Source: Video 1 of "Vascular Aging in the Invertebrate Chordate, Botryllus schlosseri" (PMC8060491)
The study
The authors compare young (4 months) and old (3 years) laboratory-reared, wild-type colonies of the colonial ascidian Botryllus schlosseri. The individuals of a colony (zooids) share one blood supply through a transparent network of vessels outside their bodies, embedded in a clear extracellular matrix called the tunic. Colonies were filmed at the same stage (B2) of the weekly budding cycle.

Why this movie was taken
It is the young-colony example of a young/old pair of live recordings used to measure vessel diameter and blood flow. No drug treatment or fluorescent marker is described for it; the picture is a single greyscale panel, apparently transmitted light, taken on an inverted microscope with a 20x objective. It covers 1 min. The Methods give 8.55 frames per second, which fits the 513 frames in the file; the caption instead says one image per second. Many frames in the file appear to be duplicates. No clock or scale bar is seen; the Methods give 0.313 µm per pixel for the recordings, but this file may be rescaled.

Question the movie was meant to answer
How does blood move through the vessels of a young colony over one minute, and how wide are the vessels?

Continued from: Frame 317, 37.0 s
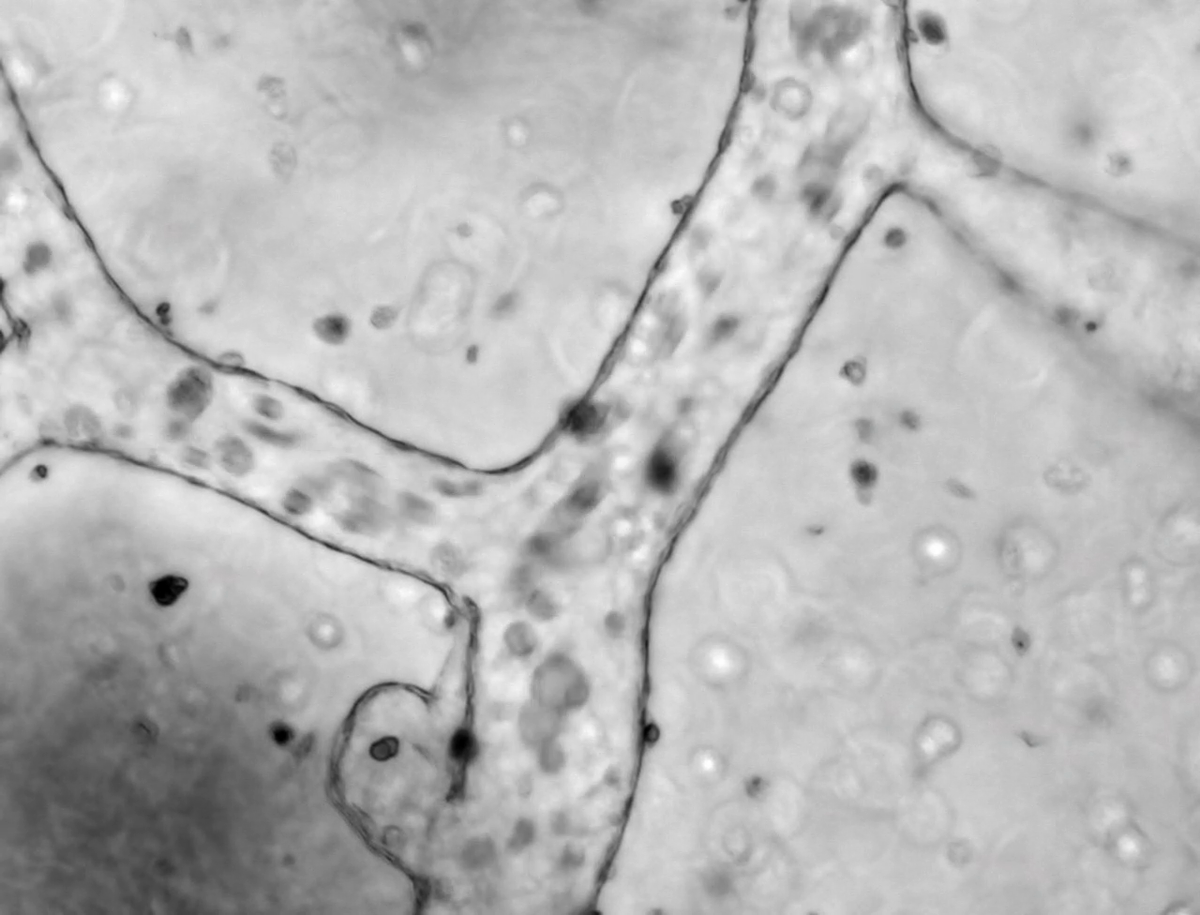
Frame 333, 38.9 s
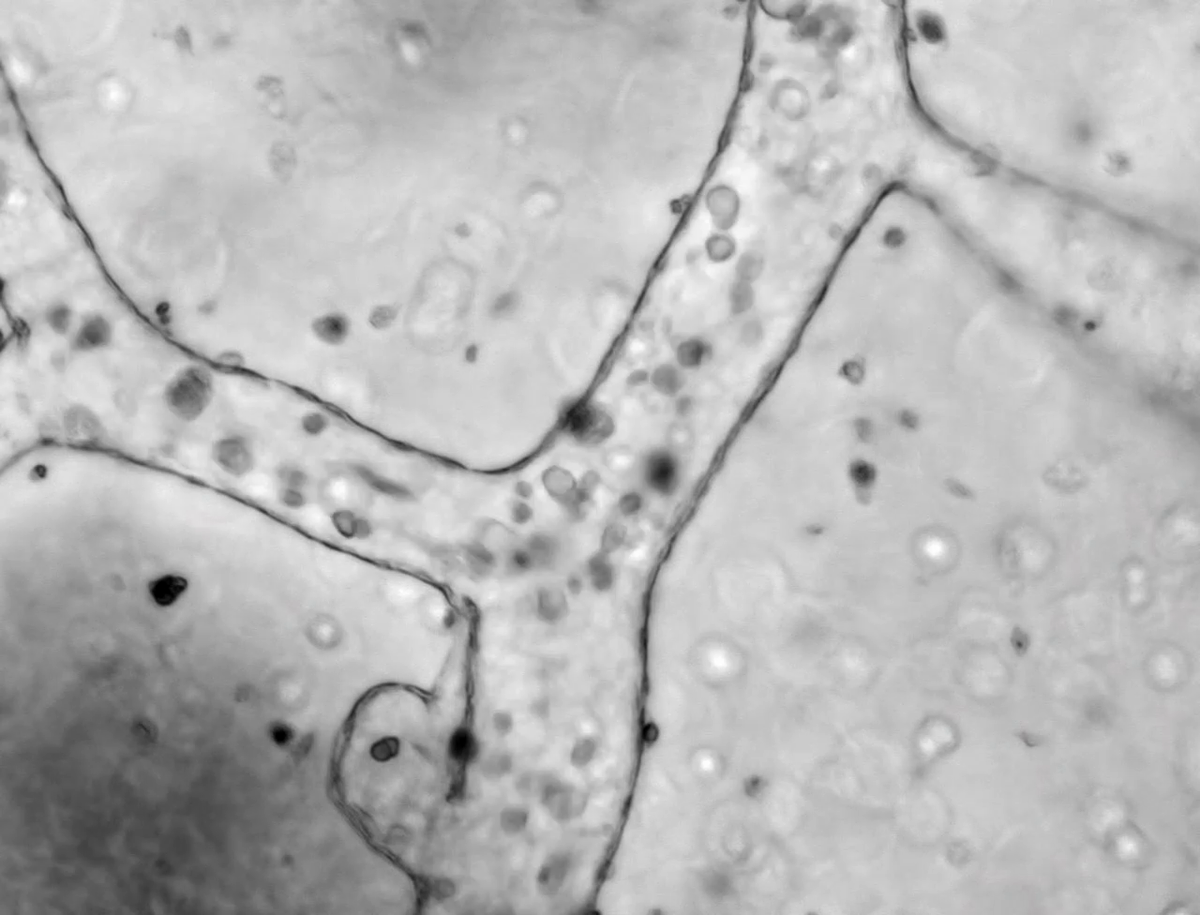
Blood now drains back out of the side branch while the upper limb supplies the junction, so the two streams merge and leave through the lower limb. The reversed main stream first peaks at about 160–220 µm/s near 37.3–37.5 s on the published scale, then eases to about 50 µm/s by 37.8 s. The branch refills by 37.1 s, idles until 37.5 s as the main limbs streak, then edges inward by a few µm. From about 37.8 s it empties. One hemocyte along its upper wall returns about 20 µm toward the junction by 38.9 s, and one near the lower wall follows in step.

A pale pair in the upper limb still descends, so this is not a whole-network reversal. Blood stored under back-pressure is probably released by recoil or contraction of vessels or ampullae beyond the branch, which lie outside this view.

The two main limbs nearly pause near 38.4 s and again by 38.9 s, while the branch keeps delivering at about 20–50 µm/s, so the driving push from the upper limb is running down in beats. The aggregate has left the lower limb, probably downstream, whereas the dark junction cells and the pouch cell hold.

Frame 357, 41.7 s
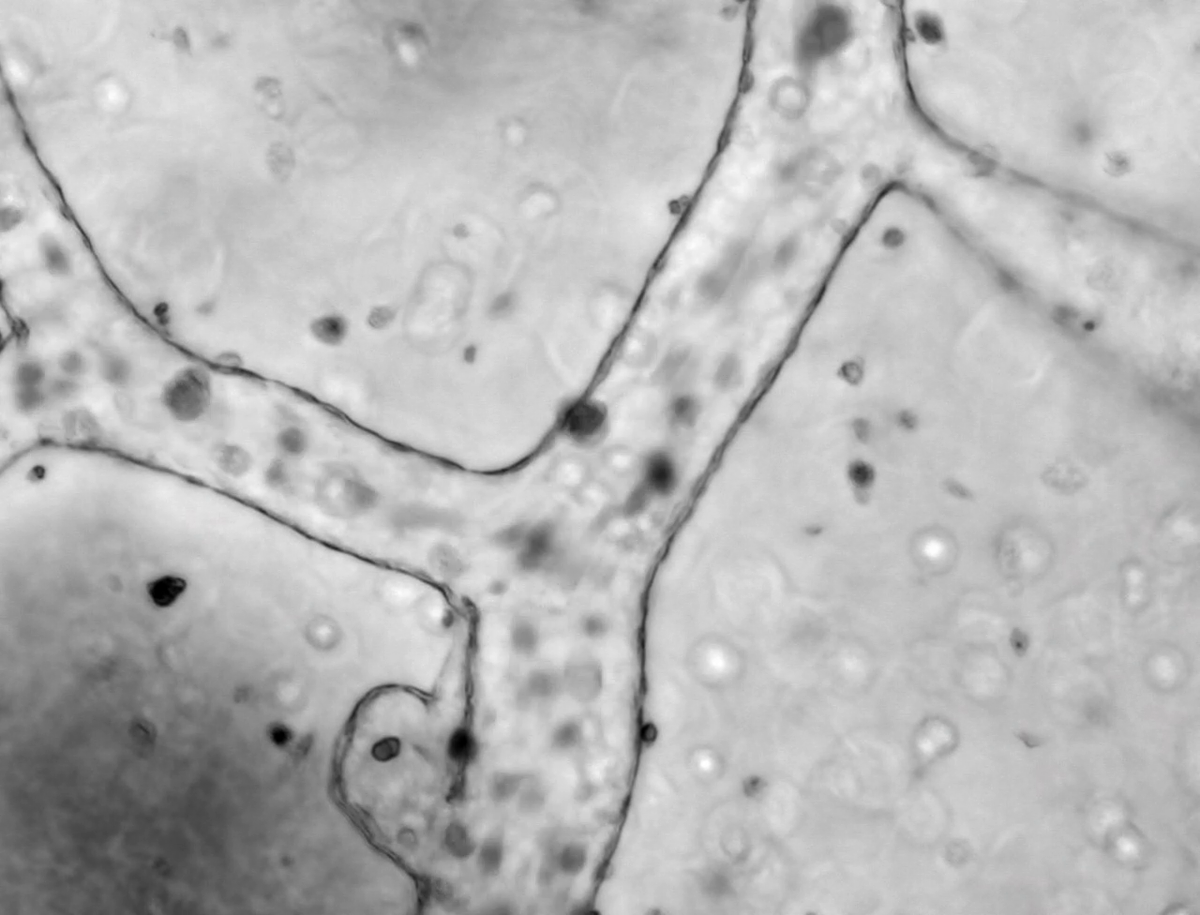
Blood in the main limbs turns upward again at 39.0 s, ending a reversal of about two seconds. A pale, loop-shaped hemocyte and its neighbours in the lower limb, carried down by 38.9 s, return to where they had been by 39.3 s. The lower limb then surges toward the junction, blurred at well over 150 µm/s near 39.7 s on the published scale, and settles to about 40–120 µm/s, while the upper limb carries blood away at about 80–170 µm/s.

The side branch is held back and then empties more strongly. One dark hemocyte near its upper wall advances about 10 µm by 39.4 s, then it and a cluster near the lower wall stay almost still until 39.9 s, just as the main limbs streak most. From 40.1 s the cells move again, reaching about 60–90 µm/s around 41 s and curving round the inner bend into the upper limb. High junction pressure during the surge probably held the branch back, and stored blood drained as it eased.

By 41.7 s lower-limb cells are more compact. The lower limb is now about 54 µm wide, about 5% narrower than at the start, a slow change independent of the switches in direction. The blurred junction mass, dark junction cells and pouch cell hold.

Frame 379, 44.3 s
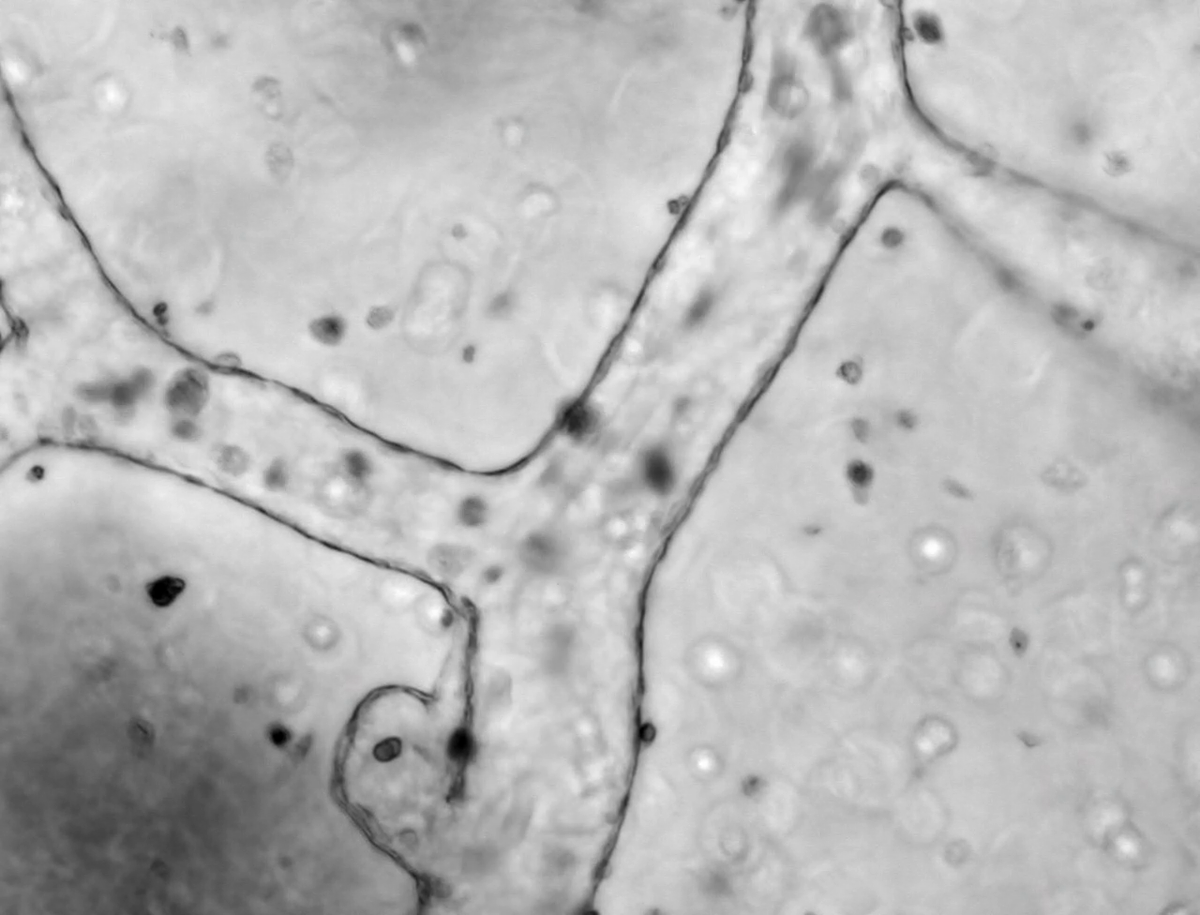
Blood flows from the lower limb and the side branch into the junction and leaves through the upper limb, with the lower limb beating so strongly that it briefly slips back between beats. Lower-limb hemocytes climb at about 50–170 µm/s in each pulse, on the published scale, but slide a little away from the junction near 42.2 and 42.9 s, when they look compact. From 43.0 to 43.5 s three that roughly keep formation climb again. A stronger surge by 43.8–44.0 s blurs the limb at over 200 µm/s.

As that surge builds, side-branch cells slow from about 30 µm/s to a near stop at 43.8–43.9 s, then recover to about 40 µm/s by 44.3 s. Rising junction pressure probably opposes the weaker branch, as it did before.

Fewer distinct cells remain in the lower limb, through blur or cell-poor plasma. The lower limb continues to narrow very slowly, to about 53 µm, while the attached junction cells and blurred mass resist the flow in this direction too.

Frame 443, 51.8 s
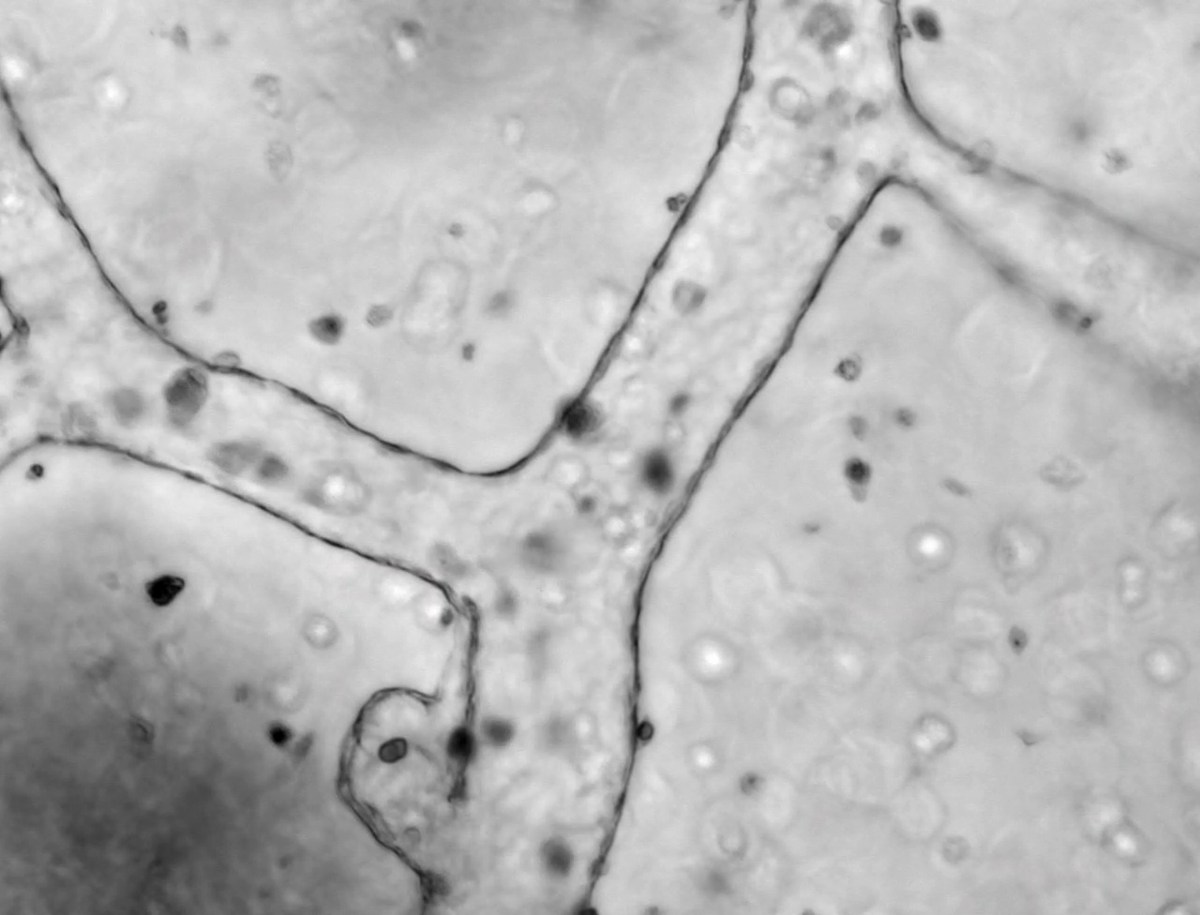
Blood surges upward, then reverses once more. Near 46.1 s the lower limb drives toward the junction at over 200 µm/s on the published scale, and the upper limb carries blood away about as fast; both lumens then look almost empty of distinct cells. The side branch is pushed back at about 30–50 µm/s until 46.7 s, then drains again, a dark hemocyte pair advancing to the branch mouth by 50.5 s. At about 49.0 s the main stream turns: lower-limb cells run away from the junction at about 150–250 µm/s and upper-limb cells descend toward it at about 150 µm/s, both easing by 51.8 s, when hemocytes look more compact. Unlike at earlier reversals the side branch keeps feeding in, at about 15 rising to 70 µm/s, and the dark pair passes from its mouth down into the lower limb.

The tunic shifts slightly with the surge and jerks by about 1 µm with the reversal, which again points to contraction outside this view.

The lower limb narrows by about 1.5 µm over this interval and the pouch's outer wall moves inward by a similar amount. Contraction of the vessel wall, elastic recoil as blood volume falls, or squeezing by the surrounding tissue could cause this. The dark junction cells and blurred mass hold.

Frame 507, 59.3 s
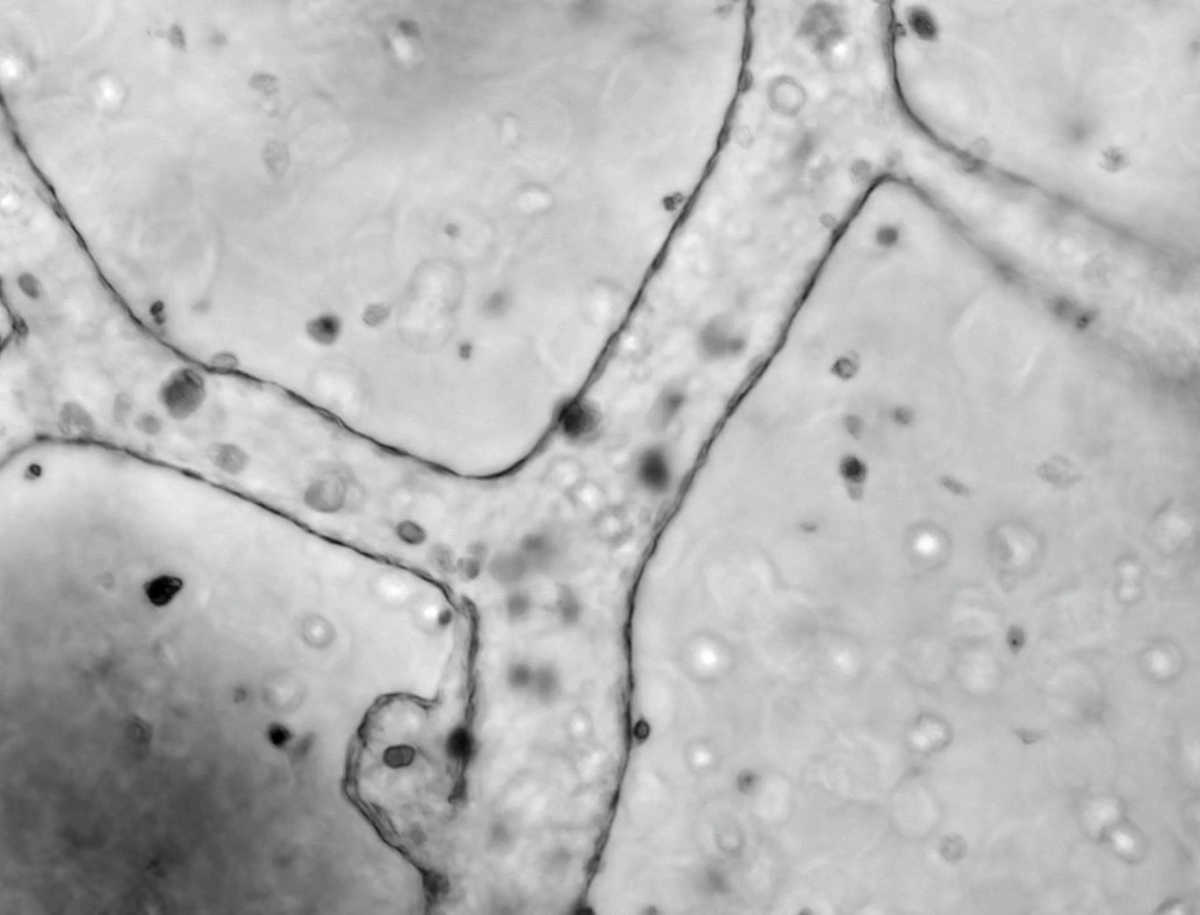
The side branch is now the main supply, and its blood divides at the junction between both limbs. Side-branch hemocytes advance at about 30–100 µm/s on the published scale, mostly in beats. Cells in the lower limb drift away from the junction at only about 20 µm/s on average, one dark group sinking steadily from 53 to 57 s, while those in the upper limb move outward at about 20 µm/s. A large pale cell at the junction at 54.3 s passes over the outer dark cell and goes up the upper limb. Each beat also makes the main limbs rock back and forth by several µm, and near 56 s both briefly flow downward. The strong drive through the main limbs has therefore faded, leaving the branch's pressure dominant. Compact cells at 59.3 s show slow, oscillating flow, not a stopped network.

The narrowing is real and general: since 51.8 s the lower limb has lost about 2.3 µm, the upper limb about 1.7 µm and the side branch about 1–2 µm, and the pouch's outer wall has come in about 2 µm. Tunic cells move the same way as the nearby wall but less. Slow contraction of the vessel network, or recoil as blood leaves, could do this. The pouch cell shifts with its wall, while the junction cells and blurred mass stay attached.

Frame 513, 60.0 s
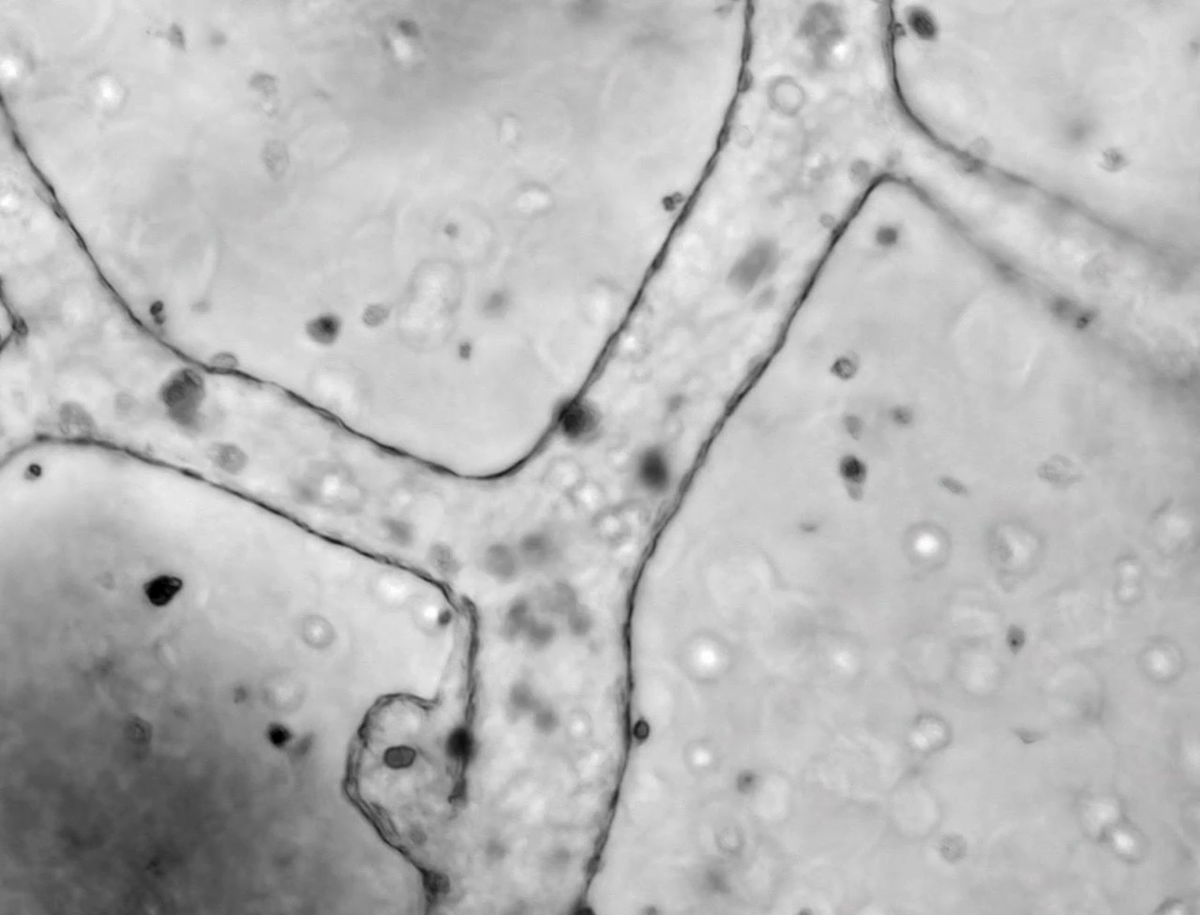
Blood from the side branch now pushes briefly down into the lower limb, so the two inputs compete for one outlet. At first both feed the upper limb: a dark pair in the lower limb climbs by several µm by 59.4 s, on the published scale. From 59.4 to 59.7 s hemocytes in the upper limb halt while side-branch cells stream into the junction at about 100–130 µm/s, and the lower-limb pair backs down about 13 µm, at roughly 50–70 µm/s. By 60.0 s the upper-limb cells climb again and the lower-limb pair has nearly stopped.

This is one turn of the beat-by-beat rocking of the past few seconds: each side-branch pulse arrives as lower-limb pressure dips. It is too brief to count as a reversal of the main stream.

The junction mass and dark cells hold. Over the minute every vessel in view has narrowed, the lower limb from about 56 to 49 µm, the upper limb from 50 to 45 µm and the side branch from about 39 to 35 µm. That slow change cannot set the direction of flow, which switched abruptly within fractions of a second, so pressure differences between the vessels best explain this young network's pulsatile, switching flow.

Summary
Pressure differences between three connected vessels set blood flow here, and they change on three time scales. Within seconds, hemocytes speed up and slow down about every 0.7 s, probably with zooid heartbeats, and the side branch and lower limb pulse nearly in opposition. Over several seconds, the main stream switches direction. Blood climbs from lower to upper limb at 0–7.7, 11.6–27.9 (with a stall at 21–23 s), 32.5–36.7 and 39.0–48.9 s, and descends at 7.7–11.4, 28.0–32.4, 36.8–38.9 and 49.0–51.8 s. The side branch usually feeds the junction, but takes in blood when the main stream surges or first reverses, then idles and drains. After 52 s it supplies both limbs. Over the whole minute, all vessels narrow, mostly after 38 s. Several cells hold their places in every flow direction.

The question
The movie answers it well for one junction. Blood moves in pulses at roughly 1.4 per second and its main stream reverses four times, each time turning back within 2 to 5 s. Speeds run from near zero to about 150 µm/s, exceeding 200 µm/s in surges too blurred to measure exactly. The frames near 7.8, 28.0, 36.8 and 49.0 s show the reversals starting; directions rest on following cells between successive frames.

Vessel widths fall from about 39 to 35 µm in the side branch, 50 to 45 µm in the upper limb and 56 to 49 µm in the lower limb. All values assume the published scale and frame rate. One young colony cannot show an effect of age.

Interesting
1. The tunic jerks by up to about 3 µm at the start of each reversal, and smaller shifts accompany the turns back. This timing is clear. Tunicate hearts typically reverse only every one to three minutes [PMC5160921], so a squeeze by contracting zooids, which close their siphons spontaneously and sometimes together [PMC9720745], may drive the switches. That cause is a guess, since no zooid or heart is in view. Test by filming zooids, hearts and this junction together, and by suppressing muscle contraction.

2. The vessels narrow by 7–17%, and the pouch's outer wall moves in about 6 µm while the tunic shifts with it. *Botryllus* vessels and ampullae contract synchronously at about 0.01 Hz, most clearly at takeover, and move the tunic [PMC9720745]; this could be part of such a cycle. Recoil as blood leaves, or a slow focus change, could contribute. Test with recordings of several minutes and contractility inhibitors.

3. The large side-branch cell, the dark junction cells and the blurred junction mass resist flow in both directions. They may be hemocytes adhering to the epithelium, for storage or immune surveillance. Their staying put is certain, identity and attachment are not. Test with hemocyte markers, confocal depth imaging and adhesion blockers, comparing young and old colonies.

